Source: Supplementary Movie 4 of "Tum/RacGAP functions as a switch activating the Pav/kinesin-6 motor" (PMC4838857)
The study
The authors purify full-length Drosophila Pav/kinesin-6 (a kinesin motor) and Tum/RacGAP (its partner protein) from baculovirus-infected sf9 insect cells, and test in vitro how each, alone or together, acts on microtubules. They also study the proteins in S2 cells.

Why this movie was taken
It is one of a set of microtubule gliding assays with different protein combinations. There are no cells. Here Pav/kinesin-6 was mixed in equal molar amounts with Tum1–65 (the first 65 amino acids of Tum/RacGAP), incubated 20 min at 22 °C, and adsorbed to a casein-treated glass coverslip. Fluorescent microtubules (shown in green) were then added with 1 mM ATP in buffer with 150 mM KCl. The microtubules are polarity-marked: the brighter part is the minus end. The motor proteins are not labelled. Single panel, widefield fluorescence; no clock or scale bar in the frames, and the frame interval is not stated.

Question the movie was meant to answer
Do microtubules move over a surface coated with Pav/kinesin-6 plus the Tum1–65 fragment, and if so, which end leads?

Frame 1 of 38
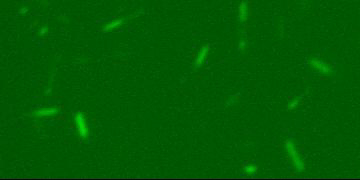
Pav/kinesin-6 is fixed to the glass here, so its motor domains should grip microtubules from solution and, if they step using ATP, push the filaments along. Kinesin-6 motors generally walk toward the plus end; an anchored motor that does this drives the microtubule minus end first, so the brighter segment should lead. In cells, Pav and Tum/RacGAP form centralspindlin, which bundles midzone microtubules and helps position the cytokinetic furrow. In related proteins, the N-terminus of the RacGAP subunit binds near the kinesin's neck, so Tum1–65 probably tests whether this short stretch, without the GAP domain, is enough to allow or alter motility. The 150 mM KCl weakens electrostatic contacts, making binding and movement a stricter test.

At the start, a sparse population of short microtubules lies in varied orientations, most in focus and so probably held close to the motor-coated surface. Several show their polarity: a bright minus-end segment continues into a faint plus-end extension, clearest on the filament at the upper left of centre and weakly on the near-horizontal one in the close-up. On others the dim part is too faint to see, so their polarity is uncertain. A few blurred, faint ones may be loosely attached or out of focus. One frame cannot show whether any are gliding.

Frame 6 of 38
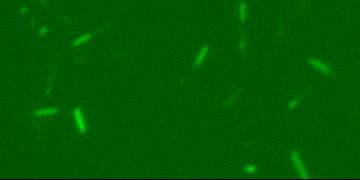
Surface-bound Pav/kinesin-6 with Tum1–65 is transporting some microtubules, and the one with clearest polarity glides minus end first. The polarity-marked filament at upper left of centre advances more than its bright segment's length, bright end leading and dim plus-end tail following. This is what anchored plus-end-directed motors would produce. Drift is excluded because close neighbours stay put and filaments travel along their own axes in different directions.

Gliding is uneven: this filament covers most of its distance early, then slows, while the long microtubule near the lower edge barely moves at first and then speeds up. The short bright one at lower left creeps steadily lengthwise. Neither shows a clear dim segment, so they do not test direction. Several others remain fixed, perhaps held by inactive or poorly oriented motors. Variable numbers of engaged motors could explain the speed changes. The movie alone cannot say how much Tum1–65 contributes; that needs the Pav-only comparison.

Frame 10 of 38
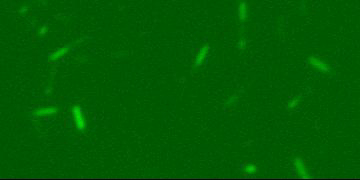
Anchored Pav/kinesin-6 with Tum1–65 keeps driving the polarity-marked microtubule minus end first. The filament advances by more than the length of its bright segment, with the dim plus-end tail still trailing along nearly the same path. It moves modestly at first and faster in the second half, so its earlier slowing was temporary. The changing speed probably reflects motors binding and releasing along the filament, or a few dragging motors letting go. Its leading end comes close to the upper part of a faint, stationary microtubule, but it does not stall or visibly deflect.

The long microtubule near the lower edge also slides lengthwise, in uneven steps, partly out of the field. The short bright one at lower left creeps only slightly, in the opposite sense. The near-horizontal filament beside it and most others stay put, so transport remains local to individual filaments. Direction still rests mainly on one clearly marked microtubule.

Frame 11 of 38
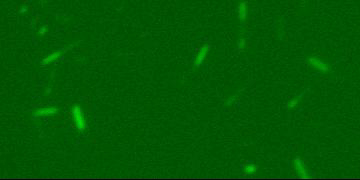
Pav/kinesin-6 on the glass continues to push the clearly marked microtubule minus end first. In this single interval the filament advances about a third of its bright segment's length along its own axis, and its dim plus-end tail follows on nearly the same line. The leading end has now passed the upper end of the faint, stationary microtubule without turning or stalling, so that neighbour is not an effective obstacle. It may not physically touch the gliding filament.

The long microtubule near the lower edge and the short bright one at lower left barely move, so their motors are probably paused or held back by others that grip without stepping.

Two small microtubules right of centre carry faint extensions beyond their brighter segments, as they have since the start, which suggests their polarity. The extensions look a little stronger here, but this is within their frame-to-frame flicker, so nothing shows that these filaments have newly bound. Both stay in place: a polarity-marked microtubule held on this surface is not necessarily transported, and these two do not test direction.

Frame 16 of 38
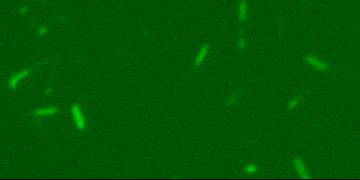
Pav/kinesin-6 with Tum1–65 keeps driving the clearly marked microtubule minus end first, but at an uneven pace. The filament advances about one and a half bright-segment lengths, with its dim plus-end tail following. Its steps vary more than twofold, slow at first and fastest just before the last one, so the balance of stepping and dragging motors probably still fluctuates.

A second short, bright microtubule appears ahead of it, probably landing from solution and binding surface motors. It moves, slows, and then speeds up again, covering between one and two of its own lengths. A faint extension lies on its trailing side. If that extension is its plus end, it too travels minus end first, which would be modest independent support.

The two paths converge and the leading ends meet, giving what looks like one bent filament. Overlap of two microtubules explains this better than bending of one. Contact has not stopped the longer filament, and the movie cannot yet show whether they are cross-linked.

Most neighbours remain fixed. The short bright microtubule at upper right has begun to creep along its axis, by about a tenth of its length, which could be a few stepping motors working against drag.

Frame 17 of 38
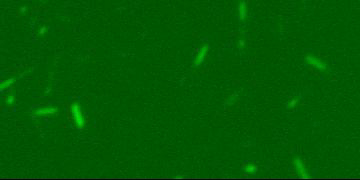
Pav/kinesin-6 with Tum1–65 carries the two microtubules that met onward along separate paths, so their contact did not hold them together. The bent shape resolves into two filaments, confirming overlap rather than bending. Any cross-link was too weak or brief to resist the motors, although centralspindlin bundles microtubules in cells. Here the motors are adsorbed to glass, so this crossing says little about bundling.

The clearly marked microtubule advances about three quarters of its bright segment in this single interval, its largest step so far and more than twice its step between frames 10 and 11. Its bright minus end is leaving the field, with the dim plus-end tail trailing. The shorter microtubule covers a similar distance in a different direction, as expected if the same motors drive both. Both roughly double their step together, so a shared cause, such as a longer gap between frames, cannot be excluded. A very faint haze behind the shorter one may be its plus-end tail, but this adds only weak support for minus-end-first motion.

Their neighbours barely move, which argues against flow or drift.

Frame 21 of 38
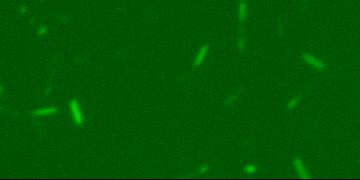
Anchored Pav/kinesin-6 with Tum1–65 now transports a second microtubule with readable polarity, giving independent evidence for minus-end-first gliding. A short bright segment enters from the lower edge and advances two to three times its own length, and a faint plus-end tail becomes visible trailing behind it. It moves fairly evenly at first, then slows and almost stops, as if its motors paused or a poorly stepping motor caught it. It heads roughly opposite to the first marked microtubule, so flow cannot explain both.

The first marked microtubule slides out of view, bright end first, its dim tail following. The shorter one it had crossed also reaches the edge and can no longer be followed reliably.

The short bright microtubule at lower left and the one at upper right creep slightly along their axes, probably driven by few motors or opposed by gripping ones. Most others remain fixed, including the long one at the lower edge, so motility still varies strongly between filaments.

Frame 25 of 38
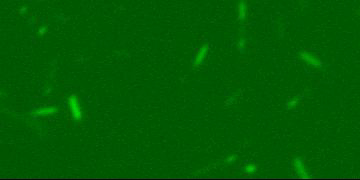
Pav/kinesin-6 with Tum1–65 resumes transport of the second polarity-marked microtubule, so its near-stop at the lower edge was a pause rather than permanent capture. Its short bright minus end leads for about three of its own lengths, and more of the long, faint plus-end tail enters the field behind it. The filament restarts slowly, moves fastest midway, then slows again, probably as the balance between stepping and gripping motors shifts. The extended view of the tail makes this a firmer second case of minus-end-first gliding.

The short bright microtubule at lower left and the one at upper right each creep along their own axes by only a fraction of their length. Weakly productive or opposed motors would explain this, but neither has a dim segment clear enough to test direction. Other filaments stay fixed, including the vertical one near the upper edge with a visible dim extension, so surface attachment alone does not ensure gliding.

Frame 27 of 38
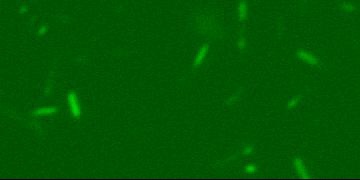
Pav/kinesin-6 with Tum1–65 keeps moving the second polarity-marked microtubule minus end first. Its bright end advances about one and a half of its own lengths, with the faint plus-end tail following on nearly the same line. The first step is roughly twice the second, so it is slowing again without stopping, and a fluctuating number of engaged or dragging motors remains the likeliest cause. It passes the compact bright microtubule beside it, which stays put, so flow is not carrying them.

The short bright microtubules at lower left and upper right creep a little further along their axes, mostly in the first step, still without readable polarity.

Another short microtubule enters at the upper right edge and moves inward. It may be gliding, but its track is too short and its dim segment too unclear to test direction. A diffuse patch near the top is probably an unbound microtubule above focus.

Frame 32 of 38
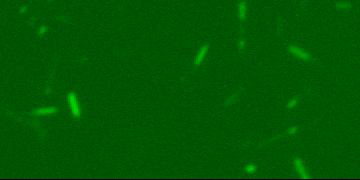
Pav/kinesin-6 with Tum1–65 now gives the second polarity-marked microtubule its longest sustained run, still minus end first. Its bright end advances four to five of its own lengths while the faint plus-end tail follows nearly the same line. One step early in the run is shorter, then the pace stays almost constant. The slowing noted before was therefore brief, and enough stepping motors probably now stay engaged along the long tail to outweigh any that grip without stepping.

The upper-right microtubule behaves differently: it hardly moves at first, then jumps about a quarter of its length along its axis and nearly stops, as if a restraining motor let go. A short, faint extension trails its rear end, with nothing comparable ahead of it. The extension has been there since the start of the movie, although it is close to background in any one frame. If this is the plus end, this filament also moves minus end first, which gives modest support from a third filament.

The microtubule that entered at the upper right edge shifts slightly, then stays put, so it adds no test of direction. The lower-left filament and most others remain fixed.

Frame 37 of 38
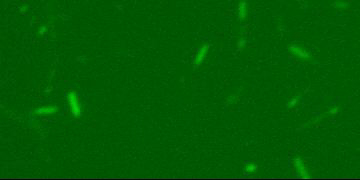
Anchored Pav/kinesin-6 with Tum1–65 carries the second polarity-marked microtubule onward, still minus end first. Its bright end advances about four of its own lengths, and the faint plus-end tail follows the same gently curving path. The run is broken at the start: the first step is only about a third of the next, then the filament moves quickly before easing in the last step. The steady pace seen just before therefore did not last, even with a long tail available to many motors. A transient grip by a poorly stepping motor is a likely cause, though motor number cannot be seen here.

Two very faint microtubules without a bright segment also move into the field, one from the upper edge near the small spots at upper left and one from the lower edge near the lower-left filaments. Each travels roughly along its own axis. They may be gliding or still settling onto the surface, and with no marked end they cannot test direction.

The small microtubule that the marked one passes stays in place, as do the lower-left filament and most others. The upper-right one has stopped after its jump. Late in the movie, Pav with Tum1–65 thus still supports minus-end-leading transport, but of only a minority of filaments; the role of Tum1–65 itself remains untested here.

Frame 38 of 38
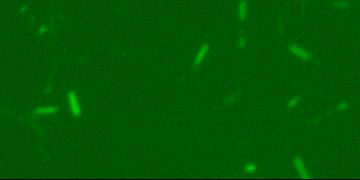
Pav/kinesin-6 on the glass, with Tum1–65, is still pushing the second polarity-marked microtubule minus end first as the movie ends. Its bright end advances about one of its own lengths in this single interval, and the faint plus-end tail shifts forward along the same line. The motors holding it are therefore still stepping, and the easing seen just before did not become a stall. The small microtubule it passed and the other bright neighbours stay in place, which again argues against flow.

Across the movie, two microtubules with clear polarity both glide bright end first, in roughly opposite directions, and the upper-right creeper probably does the same. This is the pattern expected if the anchored motor walks toward the plus end. Most filaments bind but hardly move, probably because many adsorbed motors are inactive, badly oriented or gripping without stepping. Pav with Tum1–65 is thus sufficient for gliding in 150 mM KCl. In the study's companion Pav-only movie, microtubules bind but none makes a sustained run, so the fragment probably helps to switch on productive stepping. That control is one field whose salt and frame interval are not given here.

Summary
Pav/kinesin-6, mixed with Tum1–65 and adsorbed to glass, grips microtubules and uses ATP to slide some of them. An anchored motor that walks toward the plus end pushes the filament minus end first. No time scale is given, so only frame numbers can be used.

From frame 1, one polarity-marked microtubule glides with its bright minus end leading and dim plus-end tail trailing. By frame 11 it has moved about three bright-segment lengths, and it leaves the field between frames 17 and 21. A shorter filament lands by frame 12 and crosses its path around frames 15–17, and the two separate without staying joined. A second marked microtubule enters from the lower edge around frames 17–18, pauses near frame 21, and then glides to the right side of the field by frame 38, also minus end first.

Two short bright microtubules creep by one length or less over the movie, and the long lower one slides partly out of view by frame 10, then stalls. Two very faint filaments move into the field after frame 32. Most others stay fixed, probably held by inactive, misoriented or non-stepping motors.

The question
Yes: microtubules move over Pav/kinesin-6 plus Tum1–65, and the minus end leads. The movie answers both parts clearly, though direction rests on few filaments. The first marked microtubule shows it in frames 1–17 and the second in frames 21–38. They travel roughly opposite ways past stationary neighbours, which excludes flow or drift. The upper-right creeper has a short, faint extension on its trailing side throughout, which is modest support from a third. Minus-end-leading gliding implies plus-end-directed stepping by the anchored motor. Only a minority glide well, and the movie gives no speed.

Whether Tum1–65 matters needs a Pav-only control. In the study's Pav-only movie, microtubules bind the surface but none makes a sustained run over 32 frames. Tum1–65 therefore probably helps Pav to step productively, rather than merely riding along. One field of each, with salt and frame interval of the control not stated here, cannot give the size of the effect.

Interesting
First, this short Tum fragment seems to switch Pav on, whereas in worm centralspindlin a dimerised N-terminal piece of the partner, CYK-4, slows an already motile kinesin (PMC4395295). Fly Pav may start out inhibited or poorly oriented on glass, and Tum1–65 may change its neck or how it sits there. The contrast with the Pav-only movie is clear; the mechanism is a guess. Titrating Tum1–65 against Pav held by a tag at matched density would separate the two.

Second, the second marked microtubule repeatedly slows and restarts (frames 21–38), while other filaments only creep. Individual motors may switch between stepping and gripping, perhaps as Tum1–65 binds or releases. The slow steps do not occur together in different filaments, so uneven frame timing is unlikely to explain most of them. Labelled Tum1–65, imaged by TIRF while its concentration is varied, could show whether pauses track its binding.

Third, two crossing microtubules separate at once (frames 15–17), although centralspindlin bundles microtubules in cells. Adsorbed motors may be unable to cross-link, or the fragment may lack what bundling needs. This is one event, so confidence is low. Comparing full-length Tum and the fragment in a solution bundling assay would test it.

